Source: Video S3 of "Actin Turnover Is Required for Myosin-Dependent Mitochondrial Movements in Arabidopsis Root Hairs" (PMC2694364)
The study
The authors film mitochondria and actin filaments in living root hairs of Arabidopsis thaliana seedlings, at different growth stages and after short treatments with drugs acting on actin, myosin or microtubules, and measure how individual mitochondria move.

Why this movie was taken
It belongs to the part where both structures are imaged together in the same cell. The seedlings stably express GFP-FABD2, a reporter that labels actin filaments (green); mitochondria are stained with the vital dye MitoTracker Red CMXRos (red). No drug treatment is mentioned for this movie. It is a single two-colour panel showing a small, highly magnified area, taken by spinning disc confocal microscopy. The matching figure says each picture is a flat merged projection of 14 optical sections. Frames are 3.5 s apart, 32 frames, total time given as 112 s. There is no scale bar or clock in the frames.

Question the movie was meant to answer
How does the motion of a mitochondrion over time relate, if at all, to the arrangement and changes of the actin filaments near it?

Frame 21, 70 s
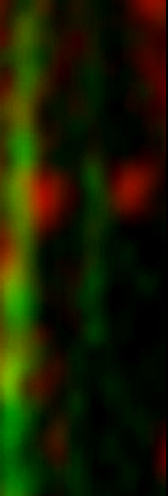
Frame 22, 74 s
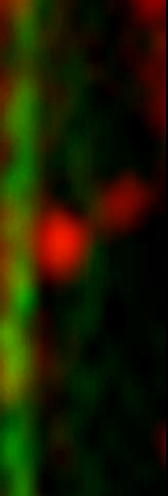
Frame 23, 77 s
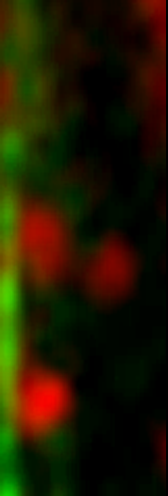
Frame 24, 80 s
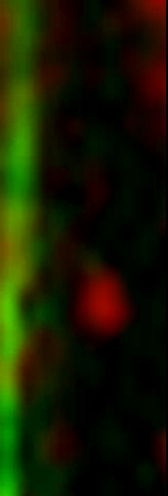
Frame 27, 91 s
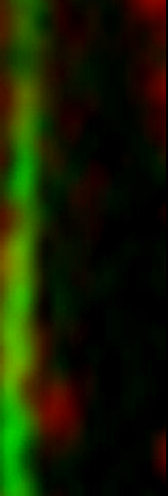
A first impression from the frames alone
The isolated mitochondrion changes from wobbling to a sustained run just as a fast mitochondrion passes close by. Seen: the isolated mitochondrion makes small or reversing steps until about 70-74 s. At 74 s the bright runner lies beside it and the isolated one tilts toward it. At 74-77 s both jump the same way, the isolated one by its largest step. It then keeps advancing in most intervals until 94 s, after the runner has gone, while mitochondria at both cell margins barely move. Inference: the passing organelle may have recruited its neighbour through shared cytoplasmic drag, a brief physical link, or release from a tether. Drag alone should fade once the runner leaves, so the persistence of the run suggests a lasting change of state, such as myosin engagement or a local stream that stays on. Established: myosin-driven organelles can entrain cytoplasm in plant cells. This is a single event, so coincidence is possible.

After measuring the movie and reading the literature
One mitochondrion's run coincides with actin clearing
In one event in one root-hair movie, a slowly wandering mitochondrion began a run of about 20 seconds just as fast mitochondria passed beside it, but nearby fine actin faded at the same moment, and neither the neighbour nor the actin can be shown to have caused it.

The tests that would establish a cause either could not be run or did not support one. There is one mitochondrion, one run and one movie. No tracer, mutant or faster recording is available, and actin measurements from the rest of the movie do not predict this mitochondrion's steps.

What is seen is real. The isolated mitochondrion wanders for about 74 s, with reversals, although it also drifts steadily during the first 28 s, so "wobbling" is only partly right. From frame 22 to 28 it makes six of six steps in one direction, averaging 41 px against 8 px before, then stops beside the main actin cable. Near-stationary margin mitochondria rule out drift.

Bright mitochondria pass at frames 20-23, and the largest step falls between frames 22 and 23. The passage is poorly resolved: frame 23 holds two bright objects, both gone 3.5 s later. The tracked object is brighter and larger just afterwards, leaving a modest chance of overlap or exchange of identity.

At the same time the fine actin between cable and mitochondrion falls two- to threefold and stays low, while the cable brightens. The cable begins shifting sideways one frame before the runner is visible. A shared reorganisation of actin and cytoplasm is my leading reading, at only about 40%: an earlier, comparable cable swing brought little movement, and the clearing outlasts the run. A spontaneous run is the next most likely. That the strand joined the cable, or that the runners provoked the change, is untested.

In the paper's other two movies slow mitochondria near fast ones showed no robust, directional rise in running. Video S2 gave a rise in most settings, but it was inconsistent in size and direction. Crowded tracking makes this a weak negative.

The source paper plots this same mitochondrion in Fig. 7 and labels frames 21-23 as linear movement with a close filament. The passers-by are visible but unmarked. The figure ends at frame 23; in the video the run continues with local green as low as, or lower than, in frames 18-20, which the authors call detached and immobile. For this one mitochondrion that is hard to square with a simple reading of their rule, though filaments may be below detection.

Indirect coupling of organelle motion is already discussed: booster experiments favour actin bundling over drag, and inert particles show passive streaming. What remains is one suggestive coincidence, and a figure that stops before the actin-poor part of its own movie.

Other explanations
1. Spontaneous run, coincident with the passage, about 25%. For: n=1; directed drift also occurred in frames 2-9 with no passer-by; actin measures do not predict steps. Against: the run is the strongest in the movie (6-step mean 41 against 16 px).
2. Neighbour-triggered recruitment (drag, contact, untethering), about 12%. For: the largest step falls within one frame of closest passage. Against: single event; drag does not explain persistence; no robust post-passage effect in S1 or S2.
3. Authors' rule (a close fine filament gives a run, independent of the runner), about 13%. For: a filament lies beside it in frames 21-23 (ring-green 90th percentile 47 in frame 21). Against: the run continues through frames 24-28 with ring green 2.2-7.1, against 6.4-9.8 in frames 18-20 that the authors call detached and immobile; ring green does not predict step size. Single filaments may be below detection.
4. Exchange of identity or overlap, about 10%. For: the object in frame 24 is brighter and larger (148 against 119; area 2088 rising to 2363, earlier maximum 1999; flux 244 against 206 or below), and the upper bright object vanishes in one frame. Against: 36 px step from the isolated one, against about 88 px from the upper one, with the isolated one then having to vanish.
Stage drift is excluded by the near-stationary margin spots.

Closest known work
Nearest: PMC2694364 (source, opened). Same movie and same mitochondrion; reports the switch to linear motion at u-w and attributes it to fine actin. Left over: the passers-by are not discussed, and the later, actin-poor part of the run is not shown.
Nearest on mechanism: PMC13680970 (opened, passages). In Nicotiana benthamiana, myosin-boosted mitochondria raise the motility of other organelles; the authors favour increased actin bundling over hydrodynamic drag. Same idea at population level; differs in cell type, forced motors and no single passing event.
PMC4591342 (opened, passages): inert particles have velocity profiles like those of organelles, so passive streaming can carry mitochondria.
PMC7935954 (opened, passages): wiggling versus directed motion in mesophyll; directed motion needs F-actin.
PMC3953408 (opened, passages): root-hair mitochondria follow and turn on circular actin bundles.
In the passages read, none reports triggering by a single passing mitochondrion.

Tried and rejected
- Drift or splice: rejected.
- Bleaching or global dimming as cause of the green loss: unlikely, total green about conserved and cable brighter. Large focus change: unlikely, margin red unchanged; a partial one remains possible.
- Prediction that cable shift or fine-green level tracks step size: tested, no relation (all 31 steps |rho| 0.14 or less). This went against my preferred reading.
- Neighbour test in other movies: the first version tracked background and was replaced by a masked one: S1 p=0.19 (42 events), S2 p=0.14 (41 events). Spiking 10% of events was flagged, but observed means were already partway to threshold, so real sensitivity is poorer.
- S2 run probability of 0.24 against 0.10 favoured the neighbour idea, so it was retested with local controls and time reversal: forward 0.11-0.25, reversed 0.14-0.16, local control 0.12-0.17. In 3 of 4 settings forward exceeded local control and in 1 it fell below; one setting had 0 same-direction runs. No robust effect, but a small one is not excluded.
- Tilt as evidence of a link: rejected as non-specific.

